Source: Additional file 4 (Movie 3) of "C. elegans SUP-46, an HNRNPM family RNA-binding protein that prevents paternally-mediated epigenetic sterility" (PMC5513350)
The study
The authors identify SUP-46 as a worm relative of the human RNA-binding proteins HNRNPM and MYEF2. They examine where it is found in germline, embryonic and somatic cells, and test its role in heat stress resistance and fertility.

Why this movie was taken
It is part of the basic description of where SUP-46 is in living embryos. Two embryos, one above the other in a single field, were released from the mother and mounted on an agarose pad. They express SUP-46::FLAG::GFP (green); there is no separate DNA or membrane marker. No heat stress or other treatment is mentioned for this movie. It is stated to span about 33 min of live confocal imaging, from just after pronuclear decondensation in the zygote to the four-cell stage. Images were collected by hand about every 30-90 s, so frames are not evenly spaced in time. The methods give 45 images; this file has 41 frames. Scale, clock and optical section thickness are not given.

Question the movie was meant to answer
Where is SUP-46 within the cells of the early embryo, and does its distribution change over time?

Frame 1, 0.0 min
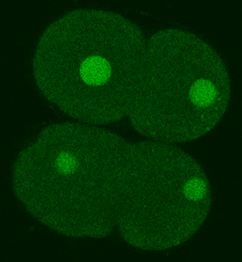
Each of these two embryos is a *C. elegans* zygote still carrying separate maternal and paternal genomes. Normally, the oocyte pronucleus migrates to meet the sperm pronucleus, the pair centres, and an asymmetric mitosis yields a larger anterior AB and a smaller posterior P1, which divide to give four cells. Early development runs largely on maternal RNA, so where an RNA-binding protein resides bears on which RNAs it can reach. The movie asks whether SUP-46 stays in place as nuclei swell, break down and reform.

Both zygotes are in pseudocleavage, a transient actomyosin constriction that accompanies polarization: the waist is partial, and cytoplasm is continuous across it. The pronucleus hugging the right-hand end is probably paternal, making that end posterior; the other, already away from its pole, is probably maternal and migrating. SUP-46 is concentrated in all four pronuclei, filling them fairly evenly, with a weaker diffuse cytoplasmic pool, so import or nuclear retention is already active. The upper zygote's larger, brighter pronuclei suggest it is slightly older, although focal plane could contribute. Faint SUP-46 specks near its posterior cortex may be P granules, the germline RNA–protein condensates, but no marker here confirms that.

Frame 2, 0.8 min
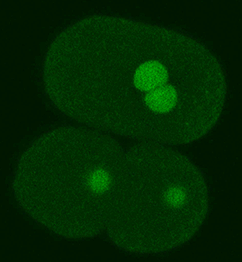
In the upper zygote, the parental pronuclei have met and the pseudocleavage furrow has relaxed, leaving a smooth outline. The maternal pronucleus travelled somewhat farther, about a quarter of the embryo's length against a fifth for the paternal one, and both meet past the midpoint toward the presumed posterior end, supporting that polarity. In other work, dynein on the maternal nuclear envelope pulls it along microtubules from the sperm-derived centrosomes, while growing asters help move the paternal pronucleus inward. Such motors probably drive this, although uneven frame timing prevents a reliable speed estimate.

The lower zygote's pronuclei are also converging but remain well apart. Its furrow still indents both sides about equally, having deepened on the side facing the neighbour and begun to shallow on the other. This strengthens the view that it is younger.

SUP-46 moves with its nuclei and still fills them evenly. The two touching pronuclei keep separate, sharp boundaries, so their envelopes are probably intact; both have enlarged slightly, consistent with continued import, although focus may contribute. SUP-46 remains weak and diffuse in the cytoplasm, with faint posterior specks.

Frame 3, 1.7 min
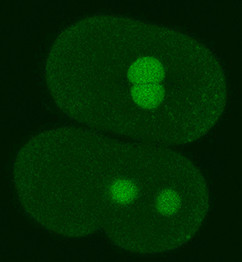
The upper zygote has begun bringing its joined pronuclei toward the cell centre and turning them. The pair has shifted anteriorly, and the line between the two nuclei now lies more nearly across the long axis. In other work, the centrosomes sit in the groove between the pronuclei, so this turn would align them, and the future spindle, with the anterior–posterior axis; dynein pulling on astral microtubules is the probable driver. The pronuclei press flat against each other, but a thin SUP-46-poor seam still separates them, so the two genomes remain in separate compartments.

The lower zygote's maternal pronucleus has covered most of the distance closed between the pair, while the paternal one moved only slightly. Its furrow has relaxed on one side but persists on the other.

SUP-46 remains strongly nuclear. Its specks are now clearer in the upper zygote's posterior, with one at the lower zygote's posterior cortex. This bias strengthens the P-granule reading, although focus may affect their visibility.

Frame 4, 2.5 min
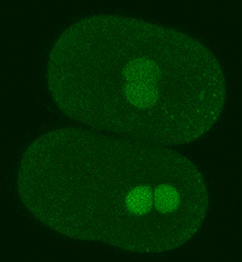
The upper zygote is entering mitosis, and its pronuclei are losing their hold on SUP-46. Nuclear signal has dropped sharply, the outlines have softened and the seam between the genomes is harder to see. The neighbouring zygote's pronuclei stay bright in the same image, so bleaching or a dimmer laser is unlikely; a focus shift may add blur. The likely cause is the envelope becoming permeable: in other work on this zygote, nuclear pores come apart in prometaphase while lamina and membrane remnants persist. That fits SUP-46 leaking out from a region that still keeps its two-lobed shape. No SUP-46 is visibly concentrated on chromosomes, suggesting that much of it was freely diffusing. Posterior specks remain while the nuclear pool falls, so they are a separate pool.

The lower zygote's pronuclei have now met in the posterior half, and its furrow has nearly relaxed. They lie end to end along the long axis, so this pair has yet to centre and turn.

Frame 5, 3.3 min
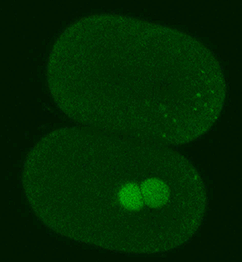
The upper zygote has lost its nuclear SUP-46 pool: the two-lobed region that was still dim a moment ago is now no brighter than the surrounding cytoplasm. This supports the earlier reading that its nuclear envelopes became permeable on entry to mitosis, letting SUP-46 mix with the cytoplasm. The pronuclei held only a few percent of the cell's volume, so their contents should brighten the cytoplasm very little. No chromosome-shaped enrichment remains, so SUP-46 probably does not stay stably bound to condensed chromatin, although a small bound fraction could be hidden. Instead, SUP-46-poor patches flank the former nuclei along the long axis, the posterior one clearer, where the centrosomes should lie. The posterior specks persist, and several are sharper, so they do not depend on intact nuclei; focus could explain the added sharpness.

The lower zygote's joined pronuclei have moved anteriorly and tilted slightly, an early sign of centration and perhaps rotation. They keep SUP-46 and a distinct seam, so their nuclear barriers still hold. The posterior pronucleus now looks larger than its partner, mainly because the partner's outline shrank, which points to focal plane more than swelling. The pseudocleavage furrow has now smoothed out.

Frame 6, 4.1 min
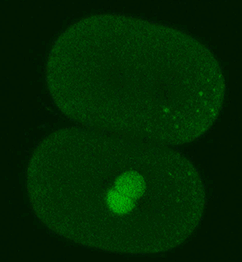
The lower zygote is centring and turning its joined pronuclei, the preparation for a spindle along the anterior–posterior axis. The pair has moved anteriorly to near mid-cell and swung by roughly 45°, from nearer the long axis to steeply across it. If the centrosomes flank the seam, as in other work, their axis is now close to the long axis, though perhaps not fully aligned. Such a large turn of the whole pair suggests torque on the nucleus–centrosome complex, probably from dynein pulling on astral microtubules. SUP-46 stays strongly nuclear, so the envelopes still retain it; the seam is fainter, probably because the pronuclei press together or overlap in the tilted view.

The upper zygote remains in mitosis, with no reformed SUP-46-rich nuclei and no cleavage furrow. Its pair of SUP-46-poor patches is now distinct, one at about 40% and one at about 67% of the embryo's length from the anterior end, both on the long axis. They probably mark the two spindle poles, although no tubulin marker confirms it. Its specks remain posterior though rearranged, and more now appear in the lower zygote's posterior, by flow, growth or a focus change.

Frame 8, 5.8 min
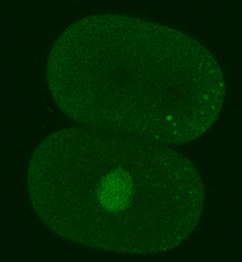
The lower zygote is now following its neighbour into mitosis. Its joined pronuclei first finished turning, until their seam lay close to the long axis, and reached mid-cell. Only then did they dim, lose the seam and blur into one oval, so centration and rotation came before the loss of SUP-46. The upper zygote's cytoplasm and specks have not dimmed, which argues against bleaching. The nuclear envelopes are probably becoming permeable, as inferred in the upper zygote at 2.5 min. The fading seam need not mean that the genomes have mixed: the pronuclei may be flattening together or overlapping in this section.

In the upper zygote both SUP-46-poor patches have shifted posteriorly, the posterior one more, from about 66% to 73% of the embryo's length. This fits a spindle pulled toward the posterior and beginning to lengthen, with dense microtubules and centrosome material excluding cytoplasm at its poles. No furrow is visible, so anaphase is unproven. The specks stay posterior, outside the larger patch.

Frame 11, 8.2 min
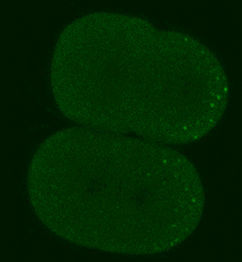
The upper zygote has begun cytokinesis. A furrow indents both sides just posterior of mid-cell, only slightly more on the free side than beside the neighbouring embryo. In other work the zygote's ring usually closes from one side first (PMC12013513), but in this section the lead is small. Before the furrow appeared, the two SUP-46-poor patches moved apart, from about 31% to 42% of the embryo's length, the anterior one moving forward at least as far as the posterior one moved back. This fits an elongating anaphase spindle, after the whole spindle had already shifted posteriorly, and strengthens the spindle-pole reading. In other work, the spindle positions the actomyosin ring, so this displacement probably sets up the larger AB and smaller P1. The specks lie posterior of the furrow, where P1 should form, and no SUP-46-rich nuclei have reformed.

The lower zygote lost most nuclear SUP-46 in one frame step and the rest by the next, repeating its neighbour's sequence. A SUP-46-poor patch was clear posterior to the fading nuclei, and its anterior partner is now equally distinct. Their nearly long-axis arrangement supports the inferred centrosome alignment. They have not moved apart since the nuclei faded, consistent with a spindle before anaphase.

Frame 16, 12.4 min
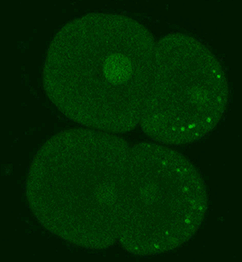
The upper embryo has reached the two-cell stage and is rebuilding SUP-46-rich nuclei. Its furrow deepened from both sides, setting a larger AB apart from a smaller P1, though final membrane closure cannot be seen without a membrane marker. AB's nucleus first appeared faintly beside the division plane, then swelled, brightened and moved toward AB's centre. SUP-46 is probably being re-imported as the envelope reseals, so its mitotic loss was reversible dispersal. P1's nucleus became clear later and remains fainter, from slower rebuilding or a different focal depth. The specks remain only in P1, strengthening the P-granule reading.

The lower zygote's SUP-46-poor patches jumped apart, from about 29% to 40% of its length, in the same step that its first shallow notch appeared, much as its neighbour's had. Two equally faint nuclei then formed between the patches' positions, where separated chromosomes should lie, which supports the spindle-pole reading. Import therefore begins while the furrow is still partial. The first notch lay on the free side, but the side facing the neighbour was indented by the next frame, so contact did not visibly block ingression.

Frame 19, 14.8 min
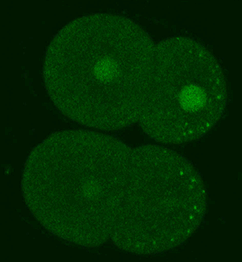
The upper embryo's AB and P1 both now hold interphase nuclei rich in SUP-46, so nuclear accumulation is restored in the somatic and germline lineages alike. P1's nucleus stayed faint, then became sharp and bright in one frame step, too abrupt for steady import alone. A shift in focal plane probably revealed much of it, so its earlier faintness was poor evidence of slow rebuilding. AB's nucleus swelled and brightened, then looked smaller and softer in the last step. It may be leaving the section; early permeabilization before AB's mitosis is possible, but unproven while it remains clearly enriched.

The lower embryo's AB nucleus stays faint, and its P1 nucleus has faded from view. Since it had only just formed, it has probably left the section rather than entered mitosis.

The upper sisters have rounded up, opening the narrow cleft between them into a wider notch, while their contact narrows slightly to about 70% of AB's width. The lower pair's contact is still broader, about 80% of AB's width, fitting its later division. SUP-46 specks remain confined to both P1 cells, mostly near the posterior cortex, though different ones are in view.

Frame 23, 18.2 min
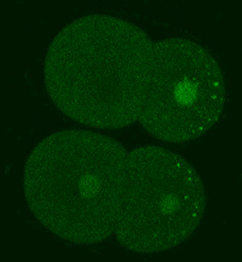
The upper embryo's AB cell is entering mitosis ahead of its sister. AB's nucleus regained brightness and size, then dimmed over three frames until it matched the cytoplasm. It faded with little change in size, while P1's nucleus stayed bright, which favours envelope permeabilization over loss of focus. The rebrightening also means that its softening at 14.8 min was probably a focal shift, not early permeabilization. In other work, AB leads P1 by about two minutes because it inherits more mitotic activators such as PLK-1, and because a replication checkpoint delays P1 more (PMC7859328). SUP-46 release now reveals this asynchrony.

P1's nucleus has gained a small pointed projection and adjacent SUP-46 specks. These may be P granules touching the envelope, but that would be early: in other work P granules start associating with nuclear pores around P3 and are fully perinuclear by P4 (PMC7900827, PMC9686995). A distorted envelope in prophase is also possible.

The lower embryo remains in interphase: AB's nucleus has enlarged and brightened, probably through continued import, and P1's has reappeared, supporting its earlier loss from the section. Obvious specks remain confined to both P1 cells.

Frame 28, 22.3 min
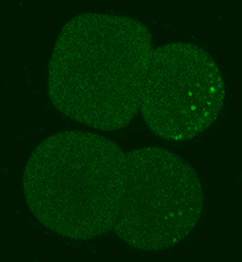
The upper embryo's P1 has followed AB into mitosis, while AB itself is probably in anaphase. P1's nuclear SUP-46 stayed bright, then faded to near-cytoplasmic level in about two frames, by 20.6 min, roughly 2.5 min behind AB, which fits the asynchrony described earlier. AB has lengthened across the embryo's long axis and its anterior side has flattened, probably because a transverse spindle is elongating and the cortex is tensing before furrowing. No furrow is visible yet. P1 has rounded up, deepening the notch between the sisters.

As P1's nucleus dimmed, its projections resolved into separate specks around its rim, and bright specks remained in that region once it was gone. They were therefore granules lying against the nucleus rather than outgrowths of its SUP-46-filled interior, and not centrosomes, since the probable poles are poor in SUP-46. P granules brought there by chance or by transient contact would fit. Later specks vary in number, partly through focus, but remain only in P1 cells.

The lower embryo's AB nucleus faded gradually, trailing the upper AB by roughly the lag between the zygotes, so it is probably entering mitosis. Its P1 nucleus vanished before AB's, the reverse of the expected order, so it more likely left the section.

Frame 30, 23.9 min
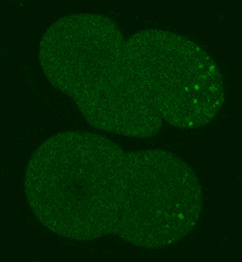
The upper embryo's AB cell has begun cytokinesis, and its division axis is tipping, which will set the dorsal–ventral axis. AB first lengthened obliquely. A shallow furrow then deepened on its free anterior side; any ingression against P1 is unresolved. One half has advanced anteriorly while the half beside the neighbouring embryo slides posteriorly along P1, probably becoming ABa and ABp respectively. In other work, the AB spindle starts transverse and skews during anaphase as it elongates within the tight eggshell, with cortical actomyosin flows contributing. ABp marks dorsal, so the dorsal side probably faces the neighbour.

P1 has shifted the opposite way, into the space vacated by AB, and changed from round to oval. Anaphase elongation or reshaping by AB could explain this; P1 has no visible furrow. Its SUP-46 specks stay posterior, where its germline daughter P2 should form. No SUP-46-rich nuclei have reformed.

The lower embryo's AB now shows a SUP-46-poor central patch, probably spindle, supporting its entry into mitosis.

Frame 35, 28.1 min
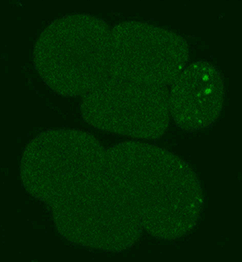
The upper embryo has reached the four-cell stage, separating the SUP-46-speck-rich P2 from its sister EMS. AB's furrow deepened first; P1 elongated with its specks posterior, then furrowed near 26.4 min, about 3 min after AB. This matches their mitotic lag and favours anaphase elongation for P1's earlier oval shape. P2 is the smaller daughter and holds nearly all the specks, as expected for P granules. One speck lies at EMS's edge beside P2, probably a remnant left on the somatic side, where P granules are normally lost. P2 shows about as many specks in this section as P1 did at 23.9 min, roughly ten, so the germline cell has kept its granules through division without visible fusion or loss. No SUP-46-rich nuclei are visible, perhaps because they lie outside this section.

The lower embryo's AB lengthened transversely, flattened anteriorly, then skewed and began furrowing as P1 shifted the opposite way. Its prospective ABp lies away from the neighbour, unlike the upper embryo's, so contact alone does not dictate this tilt.

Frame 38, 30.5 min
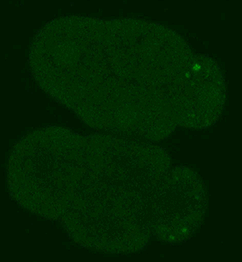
The lower embryo has now reached the four-cell stage, while the upper embryo is beginning to reload SUP-46 into its nuclei. The lower AB furrow deepened first; a notch then set a small, speck-bearing P2 apart from EMS. This repeats the upper embryo's AB-before-P1 order about 4 min later, close to the lag between the zygotes. SUP-46-poor centres in its P2 and ABa are probably late spindle-pole regions, and no nuclei are evident there.

In the upper embryo, faint rounded enrichments now mark ABa, ABp and probably P2, as expected if envelopes are resealing and import is resuming. They appeared in one step as both embryos dimmed and their outlines changed, so a focal shift probably helped reveal them, and import rate cannot be judged.

The upper EMS speck shrank and faded over two frames while P2's stayed bright, consistent with somatic P-granule loss, though it may have left focus. P2's later drop in speck number coincides with the focal shift, so it does not show fusion or loss.

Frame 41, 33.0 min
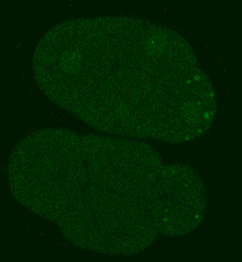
The upper embryo's four cells are returning to interphase, and all of them are now probably reloading SUP-46 into their nuclei. EMS's nucleus first emerged as a faint patch and then grew clearer, joining ABa and P2, while ABp's stays barely above cytoplasm. Somatic and germline cells therefore share the release-and-return cycle, though section depth still prevents comparing their import rates.

The notches around its P2 have shallowed and the outline has smoothed. The cells are probably relaxing after cytokinesis and pressing together, although a focal change may account for part of this. P2's large speck persisted, then gave way in one frame to several smaller ones at its periphery and beside its nucleus. This is more likely a new focal plane than fragmentation, and it cannot show whether those near the nucleus are attached to it.

In the lower embryo, the SUP-46-poor centres have filled in, probably as spindle poles disassemble. No nuclei are evident yet, fitting its lag, and obvious specks remain in P2.

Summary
SUP-46 occupies three places in these embryos: nuclei, a weaker cytoplasmic pool and posterior specks. The nuclear pool follows the cell cycle. At 0 min SUP-46 filled the pronuclei, and it stayed there as they met, centred and turned. It dispersed as each zygote entered mitosis (upper 2.5–3.3 min, lower from 5.8 min), probably because the nuclear envelopes became permeable. Paired SUP-46-poor patches, probably spindle poles, then flanked the former nuclei (upper from 3.3 min), shifted posteriorly and moved apart before an off-centre furrow (upper 8.2 min). SUP-46 then refilled the AB and P1 nuclei (12.4–18.2 min), beginning in the lower embryo before its furrow was complete.

The second round repeated the cycle out of step. In the upper embryo, AB lost nuclear SUP-46 by 18.2 min and P1 by 20.6 min; their furrows followed near 23.1–23.9 and 26.4 min. The upper embryo had four cells by 28.1 min and the lower by 30.5 min. Faint nuclear enrichment returned in the upper embryo by 33.0 min. Throughout, the specks passed almost entirely to the posterior, germline-side cells: P1, then P2.

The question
The movie answers the question clearly for the main pattern and partly for detail. SUP-46 is mainly concentrated in interphase nuclei, with a diffuse cytoplasmic pool and posterior specks (0.0, 12.4 and 18.2 min). Its distribution does change: the nuclear pool disperses at mitosis (2.5–3.3 min, and 5.8 min in the lower zygote) and then returns (12.4–14.8 min), while the specks persist and segregate to P1 and P2 (12.4, 22.3 and 28.1 min). Return at the four-cell stage is only partly shown, being faint in the upper embryo and absent from the lower by 33.0 min. Focus changes, uneven timing and possible bleaching limit comparisons of amount or import rate. Without other markers, speck identity and chromatin binding remain unproven.

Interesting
1. The specks are probably P granules. They outlasted nuclear dispersal, went to P1 and P2, and one left in EMS faded (28.1–30.5 min). Some lay against P1's nucleus as it entered mitosis (18.2–20.6 min), earlier than the P3–P4 stage at which P granules become perinuclear in other work (PMC7900827, PMC9686995). I am fairly confident of the identity, less so of the loss in EMS or any attachment to P1's nucleus. Co-imaging PGL-1 and a nuclear-pore marker in z-stacks, and depleting MEX-5 or PAR-1, would test these.

2. SUP-46 showed no visible enrichment on mitotic chromosomes and was sparse at probable spindle poles, down to about 60% of the cytoplasmic level (3.3–8.2 min). It may leave nuclear RNA targets at each division, while pole material excludes it. I am moderately sure. Histone and tubulin markers, a GFP-only control and FRAP would separate specific release or exclusion from simple diffusion.

3. SUP-46 release works as a mitotic clock. The upper P1 released it about 2.5 min after AB (18.2 and 20.6 min), and their furrows were about 3 min apart, close to the two-minute lag known from other work (PMC7859328). The lower embryo trailed the upper by about 4 min at zygotic release, AB release and P1 furrowing, so both cycles ran at similar speed. Confidence is fair, since frame intervals were uneven. Timed imaging with a histone marker, with or without CHK-1 or partial PLK-1 depletion, would test whether release tracks mitotic entry.

